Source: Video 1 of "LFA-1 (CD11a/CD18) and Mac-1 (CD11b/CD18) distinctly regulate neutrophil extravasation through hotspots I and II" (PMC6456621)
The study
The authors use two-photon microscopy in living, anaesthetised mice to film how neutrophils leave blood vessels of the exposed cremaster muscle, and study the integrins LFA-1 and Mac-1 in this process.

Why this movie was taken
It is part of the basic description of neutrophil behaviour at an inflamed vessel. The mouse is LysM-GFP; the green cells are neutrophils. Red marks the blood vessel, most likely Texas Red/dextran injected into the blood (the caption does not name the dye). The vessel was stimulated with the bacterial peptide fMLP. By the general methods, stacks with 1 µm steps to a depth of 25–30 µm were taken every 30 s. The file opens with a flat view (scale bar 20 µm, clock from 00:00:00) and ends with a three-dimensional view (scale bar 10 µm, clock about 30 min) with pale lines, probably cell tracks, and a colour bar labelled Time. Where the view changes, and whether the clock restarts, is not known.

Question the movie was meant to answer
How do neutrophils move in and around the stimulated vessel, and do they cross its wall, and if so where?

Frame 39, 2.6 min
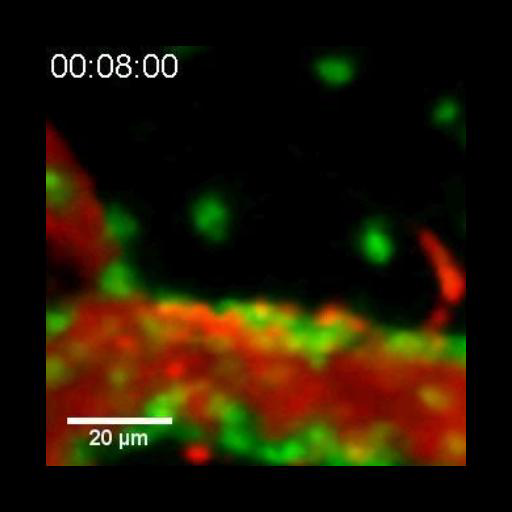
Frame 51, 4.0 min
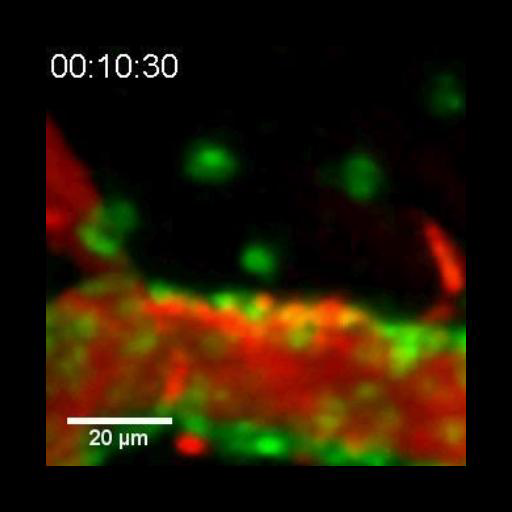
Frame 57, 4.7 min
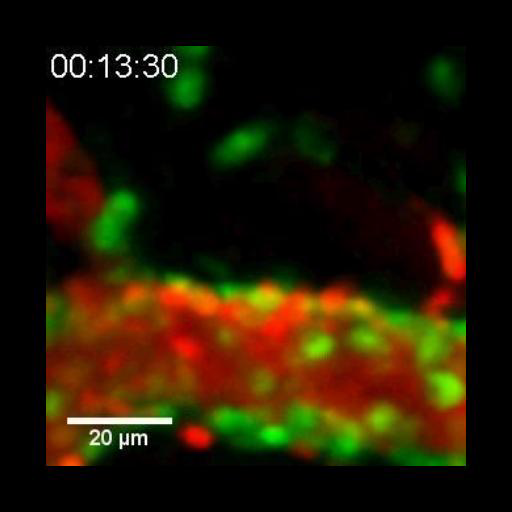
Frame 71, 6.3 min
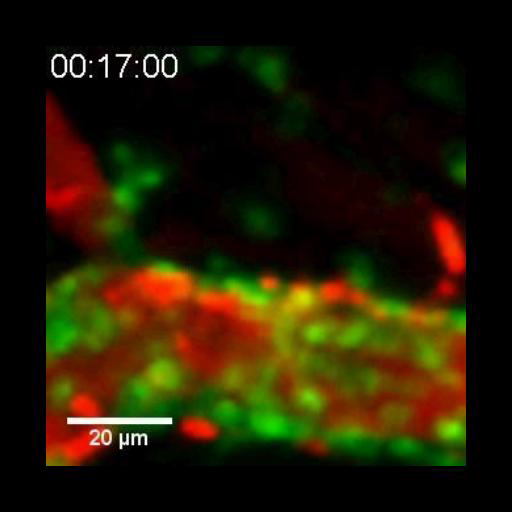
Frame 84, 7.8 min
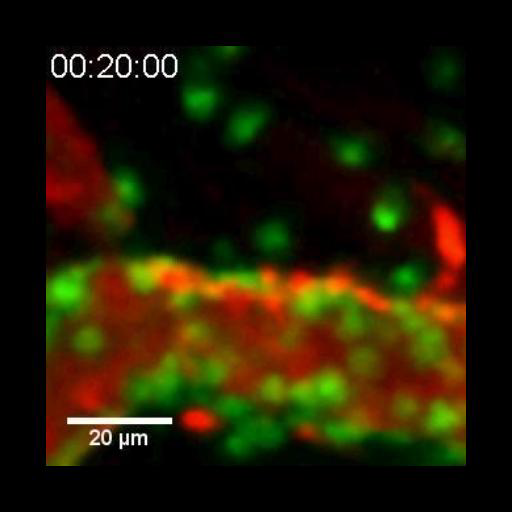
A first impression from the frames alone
Exits through the patch are almost evenly spaced in time, as if metered. Seen: the marked cells appear detached at about 4:00, 9:30, 15:00, 20:00, 24:00 and 28:30. The intervals are about 5.5, 5.5, 5, 4 and 4.5 min. The arrow times in the replay (3:30 to 27:30) give 5.5, 5.5, 4, 4.5 and 4.5 min. Independent random arrivals would usually give much more variable gaps. Neutrophils stay packed beneath the patch, so supply does not look limiting. Inference: the site may pass one cell at a time and need minutes to reset, or each passage may take about that long. The slight shortening could mean the route becomes easier. Caution: there are only five intervals, sampled every 30 s, and the cells were chosen by the authors.

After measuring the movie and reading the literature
Six neutrophils left one spot at near-even intervals
At one spot on one inflamed mouse vessel, all six neutrophils seen leaving came out singly, about five minutes apart and more evenly than random arrivals usually give, but the cause is untested and neither of the two comparison places we could score (the same wall nearby, and one other movie) showed even spacing.

Neutrophils leave an inflamed venule at a few favoured spots. In this film six use one spot on the upper wall, and the first reader noticed near-even timing, as if metered. The tests that would show metering are missing: only one other movie could be scored, and it went against it; the junctions and pericytes are not labelled; a projection cannot separate cells inside the wall from cells in the lumen.

The timing itself is real, for one patch. I removed freeze frames, corrected drift, and plotted green signal above the wall without using the arrows. All six exits found are the marked ones. Arrow gaps are 5.5, 5.5, 4.5, 4.5 and 4.5 min; the fourth arrow is at 19:30, not 20:00. Measured gaps are less even, about 3.6 to 6.1 min (coefficient of variation 0.18-0.21). Five independent random gaps would be so even in 0.1-0.3% of cases, before allowing for choice of site and pattern. The replay is the same sequence and the apparent shortening is not significant.

The cause is untested. Six of six cells pass alone, each lingering mostly 1-3 min outside the wall. Two cells cannot easily share a narrow hole, so some minimum spacing is expected. With a minimum of 2.5-3 min the measured evenness arises in about 5-22% of cases, the arrow times in 1-6%. In cultured endothelium one crossing takes about 2 min and the pore closes behind the cell. Single-file passage plus a fortunate short run is therefore my best reading. Against it, the patch stands empty for minutes although green cells are packed below, and visible dwell is often under 2.5 min. A brief rise of green beneath the patch half a minute before exit leaves paced supply open.

Neither comparison shows metering. On the same wall 10-25 µm away gaps are 12.6, 4.1, 3.4 and 5.4 min, compatible with chance, though detection there varies with height, the stretch may hold two sites, and four gaps exclude little. In Video 7, by eye, exits are irregular and one pair overlaps; the authors describe three exits within 5 min after one cell stayed elongated for over 20 min. Videos 2 and 12 could not test the point.

The paper reports the six exits and shows three times in Fig. 1a, without interval analysis in what I read; the Discussion was not read in full. Related papers count consecutive cells or map sites in space. What is new is one set of five gaps: worth a count over many hotspots, no more.

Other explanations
1. A local reset (a gap closing and reopening) sets the pace: about 15%. For: near-even gaps with an empty patch between exits. Against: five gaps at one site, no junction label, not seen in either comparison.
2. Plain chance in an exemplar movie with no dead time: about 12%. p 0.001-0.003 on measured times, weakened by an uncounted search over patterns and by the authors' choice of site.
3. Paced supply: about 10%. Against: total green under the patch has no 5 min rhythm (strongest periods 7.8 and 10.3 min). For: averaged over the six exits, that green is 17 units high 0.5 min before half-rise (SD of the trace 13), which may only be the exiting cell itself. The signal has no positive control.
4. Vasomotion, drift or acquisition: about 2%. Wall residual 0.3 µm, mainly 15.5 min, with a weak 5.2 min component (11% of power).
5. Arrow choice by the authors: about 1%. The author-free plot finds the same six and no others.

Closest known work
Nearest: PMC6456621 (source, opened): the same six cells through one site. Left as new: only the measured spacing of five gaps.
PMC9672103 (passages opened): cremaster pericyte-layer hotspots with more than 3 consecutive neutrophils, about 70% near mast cells; same serial use, no interval statistics in passages read.
PMC4737874 (passages opened): cultured endothelium; diapedesis about 2 min and the pore closes behind the cell. Gives a plausible dead time; in the passages read, no test of repeated use of one pore.
PMC10407253 (passages opened): a second wave given 5 min after the first uses nearby sites; the 5 min was set by the experimenters and diapedesis efficacy did not change.
PMC12454053 (passages opened): gap/JAIL cycling with resealing after passage in HUVEC; not tied to exit spacing in passages read.
PMC3448630, PMC10503216, PMC9827561 (passages opened): pericyte gaps and ICAM-defined hotspots; no exit-interval statistics in passages read.

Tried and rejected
Unmarked exits at the patch: 0 found, while the same plot does detect unmarked exits at 57-70 µm. Wall rhythm and paced supply: no dominant 5 min peak, without a positive control. 'Route becomes easier': trend not significant, and passage from about 3 to 7.5 µm was if anything slower later (0.95, 0.72, 0.79, 1.38, 1.17, 1.64 min). A lingering dim blob at 33-37 µm was not counted as an exit; the detector run there gave unstable output, including a CV of 0.12 from two gaps, a warning that low CVs from few gaps are weak evidence. Video 7 kymograph saturated, replaced by inspection. Video 2 registration failed.

